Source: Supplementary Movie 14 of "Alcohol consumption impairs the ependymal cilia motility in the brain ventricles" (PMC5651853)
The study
The authors film motile cilia on ependymal cells lining the brain ventricles in freshly cut brain sections, sort them into types I, II and III by beating frequency and beating angle, and test ethanol on sections or given to living rats.

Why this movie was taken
It is the ethanol-group recording of cilia labelled type II in the third ventricle; a separate movie shows the water-gavaged control. Two-month-old Wistar rats received 95% ethanol, diluted in water, by oral gavage at 6 g per kg body weight (seven days according to the figure legend); the brain was then removed and imaged. Single panel, label "3rdV_Type II_EtOH". Differential interference contrast, 60x oil objective: no fluorescent marker, and grey levels show relief, not a reporter. The caption states 200 frames per second; the file has 200 frames. A clock is printed, reading 00:31 in the last frame, but its units are not given and its match to the stated rate is unclear. No scale bar.

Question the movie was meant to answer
How do type II ependymal cilia of the third ventricle beat in a rat given ethanol by mouth?

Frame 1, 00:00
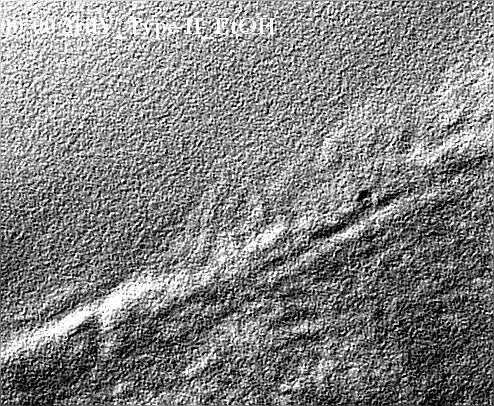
Ependymal cells form the one-cell-thick lining between brain tissue and the cerebrospinal fluid of the third ventricle, and many of them carry tufts of motile cilia. Here their apical surface is the bright relief ridge crossing the field obliquely, with tissue below it and the fluid-filled lumen above. Faint streaks rising a short way off the ridge into the lumen are probably ciliary tufts, though the grainy contrast does not resolve single cilia.

From other work, each motile cilium is built on a 9+2 microtubule axoneme. Dynein arms burn ATP to slide neighbouring doublets, and the structure converts sliding into bending. Repeated strokes of many cilia drive fluid along the wall, locally mixing and directing cerebrospinal fluid. Second messengers such as cAMP, cGMP and calcium tune the rate; in airway epithelium, brief ethanol exposure speeds beating, whereas prolonged exposure blunts its responsiveness.

This rat received ethanol before the brain was cut, so the movie probes how the cilia beat after that exposure, not the onset of a response; any ethanol effect must be judged against the water-gavaged movie. For now the wall looks continuous and ciliary material appears to remain on it, but one still frame cannot show whether it is beating.

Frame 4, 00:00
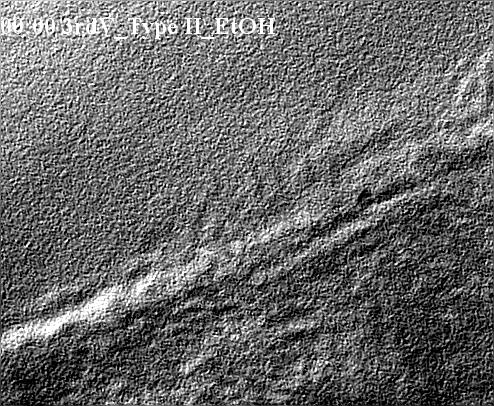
The ependymal cilia are beating: the axonemes in this ethanol-exposed wall still turn dynein-driven sliding into bending. Streaks standing in the lumen near the middle of the wall fade as the ciliary layer flattens against it, while farther along streaks change slope, ending in a more upright tuft. The bright patches in the tissue shift only slightly from frame to frame, far less than the height of these tufts, so the cilia are moving and not just the whole section. A dark spot at the wall holds still even while the patches shift, so it is probably in the optics rather than in the tissue; it is useful only as a fixed landmark.

The bright band also changes outline between frames, so it probably includes cilia leaning along the surface; my earlier reading of it as the apical membrane alone was too simple.

The shape changes differ along the wall, which suggests neighbouring tufts are at different phases of the stroke, though overlapping cilia in a thick section could look similar. No tuft can be followed through a full cycle here, so neither frequency nor angle, and therefore no ethanol effect, can be judged yet.

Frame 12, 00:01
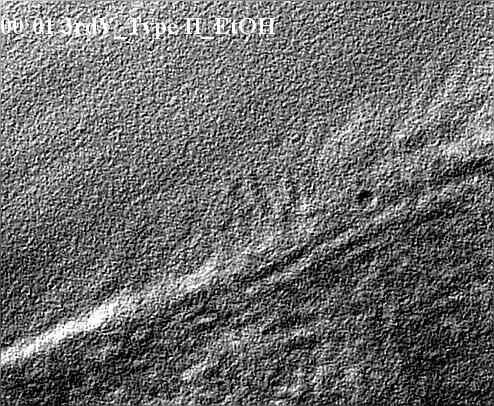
The ependymal tufts now complete the part of the stroke that was missing: along the middle of the wall cilia rise into the lumen, fold back onto the surface and rise again within this short interval, ending as faint, nearly upright streaks short of the stationary dark spot. The dynein-driven bending is therefore repetitive rather than a one-way collapse.

A large, blurred dark body lies in the ventricular fluid in a single frame at 00:00 and is gone in the next. It is probably a cell or debris outside the focal plane, carried by the fluid. Beads along the dorsal wall of the rat third ventricle travel at about 260 µm per second [PMC10513282], or little more than 1 µm in the 5 milliseconds that 200 frames per second would allow. Either the flow here is much faster, or the frames are farther apart than stated. In the second case whole beats may pass unseen between frames.

Lower along the wall, a step in the bright ciliary layer appears closer to the mid-wall tufts before the layer smooths out. A metachronal wave, in which fluid coupling makes neighbours beat in sequence, could do this, but skipped beats could mimic such travel. Beating persists after ethanol; whether it is slower or narrower still needs the control.

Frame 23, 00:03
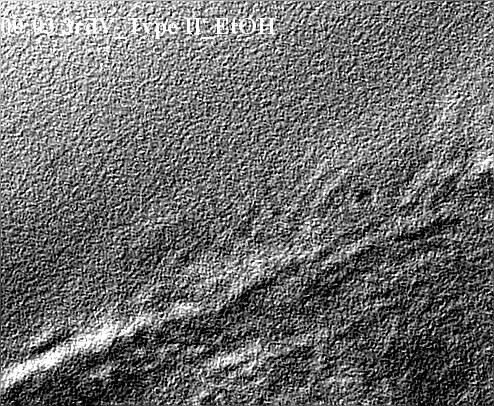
The mid-wall tufts keep cycling: cilia near the dark spot lie down, rise as long, partly curved streaks reaching well into the lumen, lean obliquely, and rise again as a distinct tuft before settling into a low, ragged fringe. Some streaks farther along the wall are hooked, as expected if dynein activity alternates across the axoneme and sends a bend along the shaft, although overlapping cilia could look hooked too. The lower stretch of the wall stays smooth for most of this interval, so the ciliary strokes are unequal along it. That weakens my metachronal reading, since no ordered wave is clear here.

From about 00:02 the tissue slides along the wall and its texture begins to change, and by the last frame the familiar patches have given way to a different pattern, with the lower wall set farther from the lumen. The dark spot is unaltered. Most likely a different depth of the section has come into focus, or the section has tilted, so the cilia now in view may not all be the ones seen before, and beating angle cannot be read safely from these positions.

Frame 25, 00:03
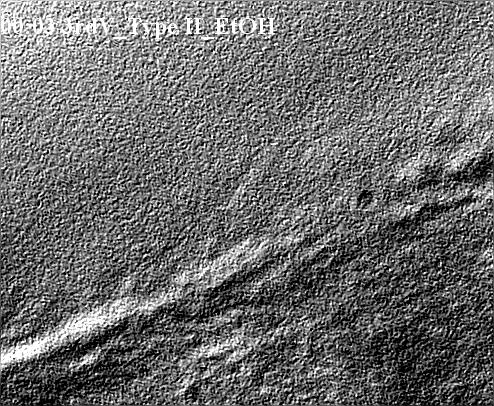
The mid-wall ependymal cilia change from low to tall and back: from a low fringe they stand up as a cluster of steep streaks beside the dark spot, then lie back along the surface as a smooth, bright layer. One oblique streak still reaches into the lumen beyond that layer. It is probably the outer part of a few cilia that have not yet folded, which would mean cilia in the same region are out of step, though its base cannot be traced. Dynein-driven bending continues in this ethanol-exposed wall, but these steps need not belong to one stroke, because whole beats may pass between frames.

The tissue keeps the new pattern that came into view at 00:03, so these tufts are probably being seen at a different depth from the first ones. Within that plane the lower wall and the patches beneath it move back toward the lumen while the spot stays put. That reversal points to the section rocking, perhaps from vibration or from the reaction force of the beating cilia. The changing outline of the lower wall therefore mixes tissue motion with ciliary strokes.

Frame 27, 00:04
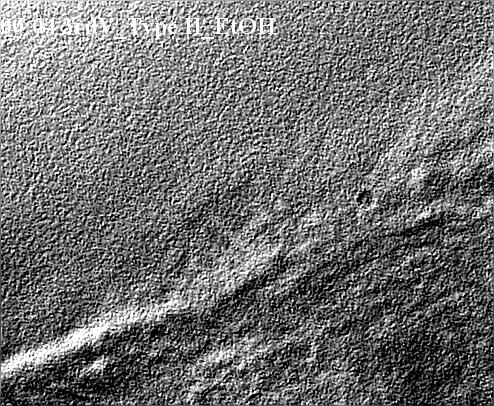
The ependymal cilia on the lower wall take a turn in the beat. Their compact layer loosens into slanted streaks lifting into the lumen, then closes into a narrow, smooth ridge. Mid-wall cilia go the other way, from a smooth layer through a ragged fringe to a broad fan leaning into the lumen, and long oblique streaks also stand beyond the dark spot. Neighbouring stretches are therefore at different stroke phases. The lower-to-middle order would fit metachronal coupling, but one sequence is too little to establish it, and skipped beats between frames could produce the same order by chance.

The tissue again shifts slightly away from the lumen, yet rocking alone would not split the layer and reclose it, so the lower wall probably carries actively beating cilia too.

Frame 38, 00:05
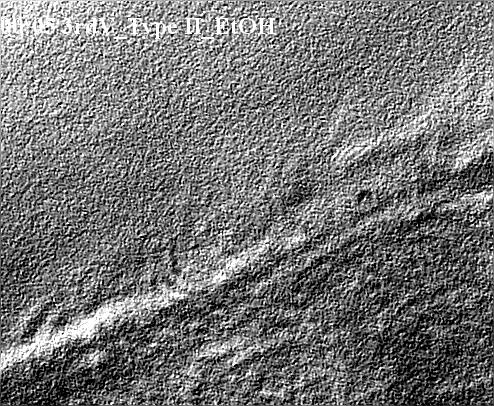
The lower-wall cilia are beating repeatedly: they lift as slanted streaks, close into a compact layer, split again and reclose into a smooth ridge, ending with short streaks rising once more. Mid-wall cilia go from a leaning fan to steep streaks and back to a low layer. By the end, the lower tufts are lifting while the middle is flat, the reverse of the start, so the neighbours are still out of step without showing a fixed travelling order.

The lifts do not come at a regular interval, so no beat rate can be read from them. Overlapping tufts may lift at different times, the section is shaking, and beats may pass unseen between frames.

Beyond the dark spot, long streaks splay into a V and then form an oblique band standing off the wall. These are probably cilia bent along their shafts, consistent with axonemal bending rather than stiff rocking at the base. The tissue keeps its altered pattern until the last frame, where the earlier one begins to show through, so most of this beating was filmed at a different depth. Axonemal drive therefore persists after ethanol; any slowing still needs the control.

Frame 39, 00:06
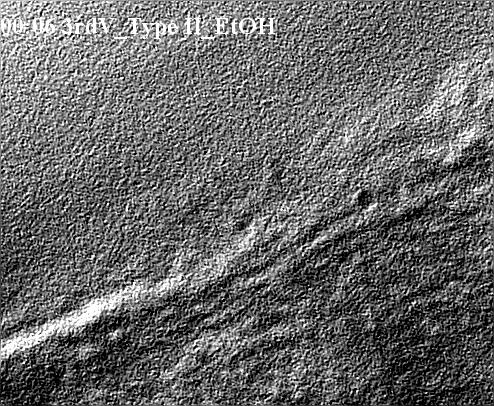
The lower and mid-wall ependymal cilia have exchanged stroke phases again. The short streaks that were lifting from the lower tufts have folded into a smooth, compact ridge, while the mid-wall layer, flat before, has loosened into a ragged fringe that curves up into the lumen at its far end. Beyond the dark spot, the oblique band standing off the wall has spread into fainter, broader streaks, probably cilia fanning apart or leaving the focal plane. Dynein-driven bending therefore continues in separate patches of this ethanol-exposed wall, but two sampled moments cannot show whether fluid coupling carries a wave between them.

The tissue patches seen before 00:03 have also come back beneath the wall, while the spot has not changed. The original depth of the section has most likely returned to focus. Part of the change in the ridge and in the far streaks may thus be a change of plane, although a split layer closing is still best explained by cilia folding down. Any ethanol effect still needs the control.

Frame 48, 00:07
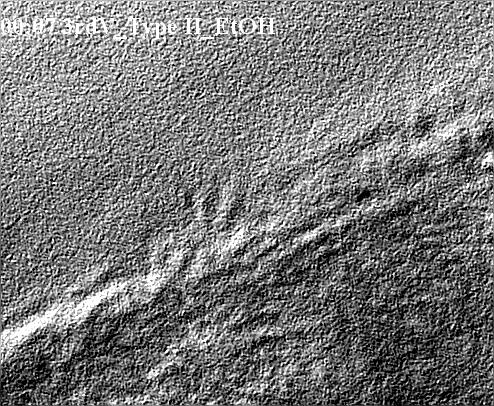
The mid-wall ependymal cilia run through more than one stroke. Their fringe folds into a compact layer, opens into a fan of fine streaks, gathers into an upright, hooked tuft, sinks back to the surface, and finally rises as two steep streaks. Different tufts may be rising each time, and beats may be missed between frames, so the gap between the two rises does not give a beat rate.

Cilia beyond the dark spot rise with the mid-wall at first, but next time fan out while it is still low, then lie back as it stands. Coupling between these patches therefore looks loose, with no steady metachronal wave.

Beneath the moving mid-wall layer, a thin bright line persists throughout. It is probably the cells' apical border, with cilia filling the space above it. The tissue holds one pattern now but slides some way along the wall toward its lower stretch, so the same tuft does not stay in quite the same place. The lower layer mostly thickens and thins, lifting clearly only where it meets the mid-wall. Vigorous bending persists after ethanol; any slowing still needs the control.

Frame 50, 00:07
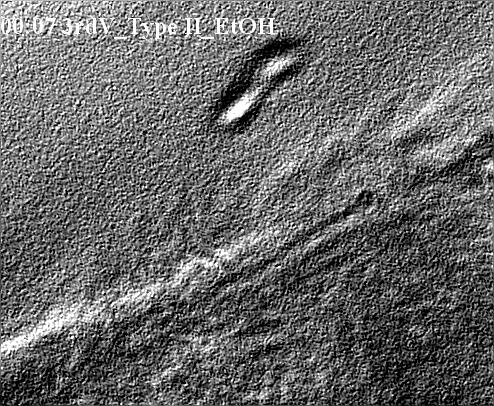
A particle has entered the focal plane in the ventricular fluid, just beyond the reach of the ependymal cilia. Its two bright lobes joined by a narrower waist suggest a red blood cell seen edge-on, perhaps released when the brain was cut, though debris could look similar. Its long axis is tilted about 25 degrees to the wall. It was absent one frame earlier, so ciliary flow may have swept it in, or it may have tumbled into focus; one appearance gives no direction or speed.

Meanwhile the steep mid-wall tufts fold into a compact layer as long streaks stand up nearer the dark spot. Those streaks then give way to a broad oblique band, leaving a small ragged crest in the mid-wall. Neighbouring patches remain out of step.

If the body is a red cell about 7 µm long, coming in from outside the field within 5 milliseconds would take a flow on the order of millimetres per second, several times the roughly 260 µm per second measured with beads on the rat third-ventricle wall [PMC10513282]. This second sudden arrival again suggests that the frames are farther apart than stated, so order and rate of beating cannot be read frame by frame.

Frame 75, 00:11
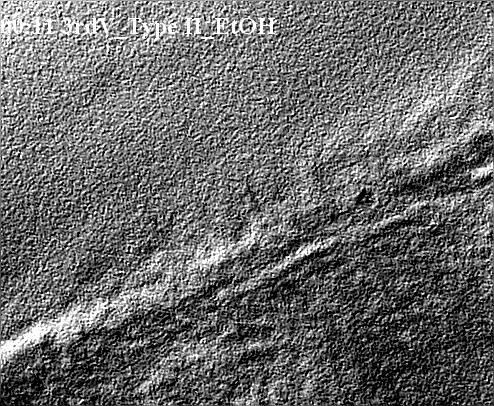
The ependymal cilia keep cycling while particles pass through the fluid above them. The two-lobed particle is gone in the very next frame. A small dark object then appears at the edge of the field, and later a blurred, elongated body shows beyond the lower wall; each is present for a single frame. The blur shows that bodies also pass outside the focal plane, but a body merely sinking out of focus should fade over several frames, and none does. The fluid therefore carries them far between frames, and the frames are probably more widely spaced than stated. These may be several cells or one tumbling; no path or direction can be traced.

Mid-wall tufts rise as fine streaks twice, settling into a compact layer between, and end as a ragged fringe. Cilia near and beyond the dark spot alternate between steep streaks and an oblique band, so bending persists without visible fatigue. Meanwhile the tissue patches creep along the wall toward its lower stretch, with only a small shift away from the lumen, while the spot stays put. The section is therefore still moving, and the tufts now at the mid-wall are not exactly those seen there earlier.

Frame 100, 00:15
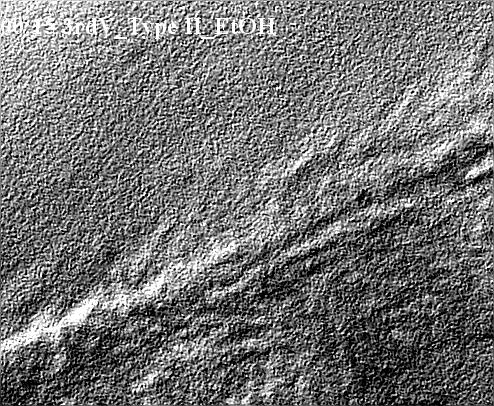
Tall ciliary tufts keep appearing at different places along the wall, without a lasting order. Steep streaks rise beyond the dark spot while much of the mid-wall lies in a compact layer, then sharp, splayed mid-wall tufts stand up, some hooked, and finally a long streak leans off the lower wall as its ridge loosens into uneven clumps. Near the dark spot, the cilia have meanwhile spread into an oblique fan.

Those moments alone would look like a metachronal wave travelling toward the lower wall. In the frames between them, however, the tallest tuft jumps back and forth between distant stretches, so the sequence does not hold. Cilia that stand next to one another tend to rise in the same frame, as fluid coupling or a shared cell would produce, but no delay from one patch to the next can be shown.

In the fluid, a large, blurred dark oval shows in one frame at 00:13 and is gone in the next, probably another cell or piece of debris out of focus. The tissue shifts only slightly, too little to raise these tufts. Large bends persist after ethanol, while frequency and angle still need the control.

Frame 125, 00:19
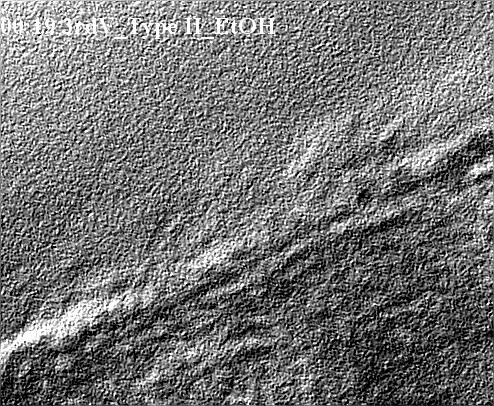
The ependymal cilia go on beating in separate patches, and no orderly advance along the wall appears. The long streak leaning off the lower wall folds down, and the lower and mid-wall cilia close into a narrow layer while those beyond the dark spot still reach obliquely into the lumen. The mid-wall and adjoining lower tufts then rise nearly together as a row of slanted streaks. One frame at 00:16 lacks the sharpening applied to the rest, and slanted ciliary streaks are plain in it too, so they are not made by that processing. As the row sinks, steep, partly hooked streaks stand at the dark spot, and a small tuft appears where the lower and middle walls meet. By the end both stretches are low again, while broad streaks stand above the spot.

Cilia within a patch probably lift together through fluid coupling, but neighbouring patches do not stay locked. Several beats may pass between the moments compared, so order remains uncertain. An elongated pale body at 00:16 and a ragged dark one at 00:18 each show in the lumen for a single frame, so material is still passing through the fluid. Tall, bent strokes still show persistent axonemal drive after ethanol, without showing whether the rate is normal.

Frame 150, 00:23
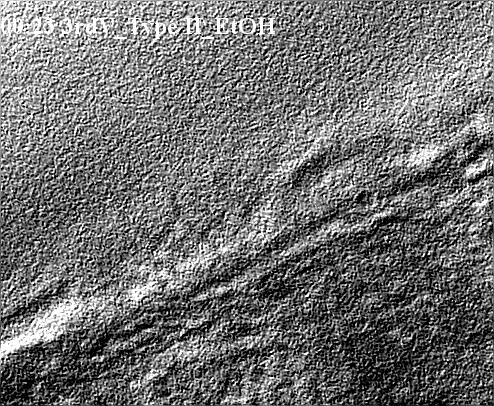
The ependymal cilia keep making large strokes in shifting patches, now out to the stretch farthest from the lower wall. Steep streaks first splay just beyond the dark spot. As these give way, a tuft lifts at the junction of the lower and middle walls, then a nearly upright streak stands at the far end while the mid-wall lies compact. A broad fan next rises above the spot, the layer sinks again, and finally the mid-wall opens into leaning streaks, one strongly curved, as expected of bends travelling along axonemes. No patch order repeats, so local coupling without a sustained metachronal wave remains likeliest.

The lower layer thickens and thins at no steady interval. Either overlapping tufts beat irregularly, or the frames skip whole beats of a regular rhythm; this stretch cannot separate the two. An elongated body crosses the far lumen at 00:22, seen in one frame only, again faster than the frames can follow. Axonemal drive persists after ethanol; its rate relative to control remains open.

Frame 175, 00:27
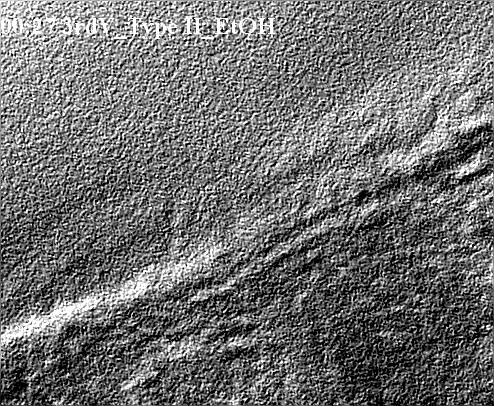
The mid-wall and far-end ependymal cilia are seen tall at different moments. Steep streaks stand beyond the dark spot while the mid-wall lies low, a hooked mid-wall tuft rises, and a similar swap follows before the lower and mid-wall cilia close into one smooth ridge. Two such swaps could mean brief locking through fluid coupling, but they could also be chance views of tufts beating independently, since beats may pass between frames.

In the second mid-wall rise, several shafts stand apart, their lower parts leaning along the wall and their outer parts curving up into the lumen. Such localised bends require uneven dynein-driven sliding or drag on the shaft, and rocking of the section could not produce them. They could belong to a recovery stroke, or to a power stroke with a lagging tip.

At 00:24 a large, dark, blurred body lies in the lumen for a single frame, probably a cell or debris out of focus and carried past quickly. The tissue also resumes its creep along the wall toward the lower stretch. Neither the two rises nor their spacing gives a beat rate, and whether ethanol slows the beat still needs the control.

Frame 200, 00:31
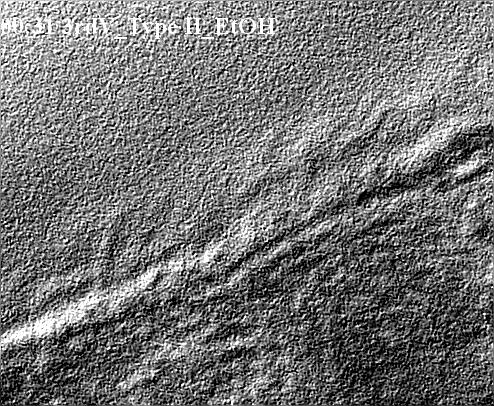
The ependymal cilia are still making tall, bent strokes as the recording ends, so axonemal drive lasts throughout this short sample. From the low ridge, a mid-wall cluster stands up steeply, sinks into a ragged fringe, rises again as long arching shafts and folds flat, while steep streaks then stand on either side of the dark spot. These give way to an oblique band off the wall, with one faint upright streak over the lower tufts.

The first mid-wall rise coincides with a broad fan above the spot, so the alternation seen just before does not continue. Closely neighbouring cilia still tend to rise together, but no fixed phase between patches can be shown. A rounded body and later two dark blurs each show in the lumen for one frame, probably drifting cells or debris, without a traceable path.

Overall, cilia in this ethanol-exposed wall remain motile and flexible, with no visible arrest. Overlapping tufts, a shifting section and probably skipped beats leave frequency and angle unsettled, and only the water-gavaged movie could show whether ethanol slowed or narrowed the beat.

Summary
Ependymal cells line the third ventricle, and their motile cilia stir and move cerebrospinal fluid. From other work, axonemal dyneins slide microtubule doublets, and the axoneme converts that sliding into bending. In this ethanol-exposed wall, cilia beat from the first moments to the end. Mid-wall tufts rose, folded flat and rose again by 00:01, and lower-wall tufts lifted and reclosed around 00:04 to 00:05. Hooked or arching shafts recurred, notably at 00:07, 00:27 and near 00:31, supporting bends within the shaft. Adjacent cilia tended to rise together, but distant patches kept no fixed order and no travelling wave could be shown. Cells or debris crossed the fluid at 00:00, 00:07, 00:13, 00:18, 00:24 and other moments, each large body lasting one frame. From about 00:03 to just before 00:06 the tissue showed a different pattern, then the first one returned, so another depth was probably in focus. The section also crept along the wall toward its lower stretch by nearly the length of the two-lobed body, about half of it before 00:07. My "mid-wall" therefore did not always mean the same cells.

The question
Partly. After oral ethanol, these cilia beat repeatedly with large, flexible strokes and without visible arrest. The contrast between 00:03, when the mid-wall layer is compact, and 00:07, when steep tufts stand there, shows both states of the tufts, though at possibly different depths; oblique shafts at 00:15 and 00:31 show that tall excursions persist. Frequency is not settled: the ciliary fringe has no regular repeat above chance anywhere along the wall. In the water-gavaged recording of type II cilia, several stretches do repeat, about every 3.5 to 4 frames, or roughly 48 to 57 beats per second if 200 frames per second holds. That lies within the 30 to 60 per second used to define type II [PMC10513282]. The difference could mean that beating after ethanol is less regular, but wider or uneven frame spacing, section motion and overlapping tufts could hide a regular beat, so it is not evidence of slowing. Beating angle is unmeasured because no single cilium was followed. In other work, short-term ethanol on rat ependymal slices did not change beat frequency significantly [PMC3626944], a different exposure from seven days by mouth.

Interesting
First, the control repeats regularly and this wall does not. Ethanol could disturb the rhythm, or this clip could skip beats; I am fairly sure of the difference between the clips, and unsure of its cause. Recordings with a time stamp on every frame, from several animals per group and with the section held still, would test it.

Second, some shafts curve strongly outward from a leaning base (00:27, near 00:31). They may be in a recovery stroke, or have tips lagging under drag. I am fairly sure of bending, unsure of stroke phase. Faster imaging of isolated tufts, with beads to show flow direction, would separate these.

Third, bodies in the fluid come and go within single frames. Beads along the rat third-ventricle wall move at about 260 µm per second [PMC10513282], too slowly to carry such a body through the field in 5 milliseconds. If the clock counts seconds, frames are about 0.16 seconds apart and that ordinary flow would be enough. I think wider spacing is likelier than flow many times faster, but the clock's units are unknown. Tracking beads of known size at a verified frame rate would settle it.

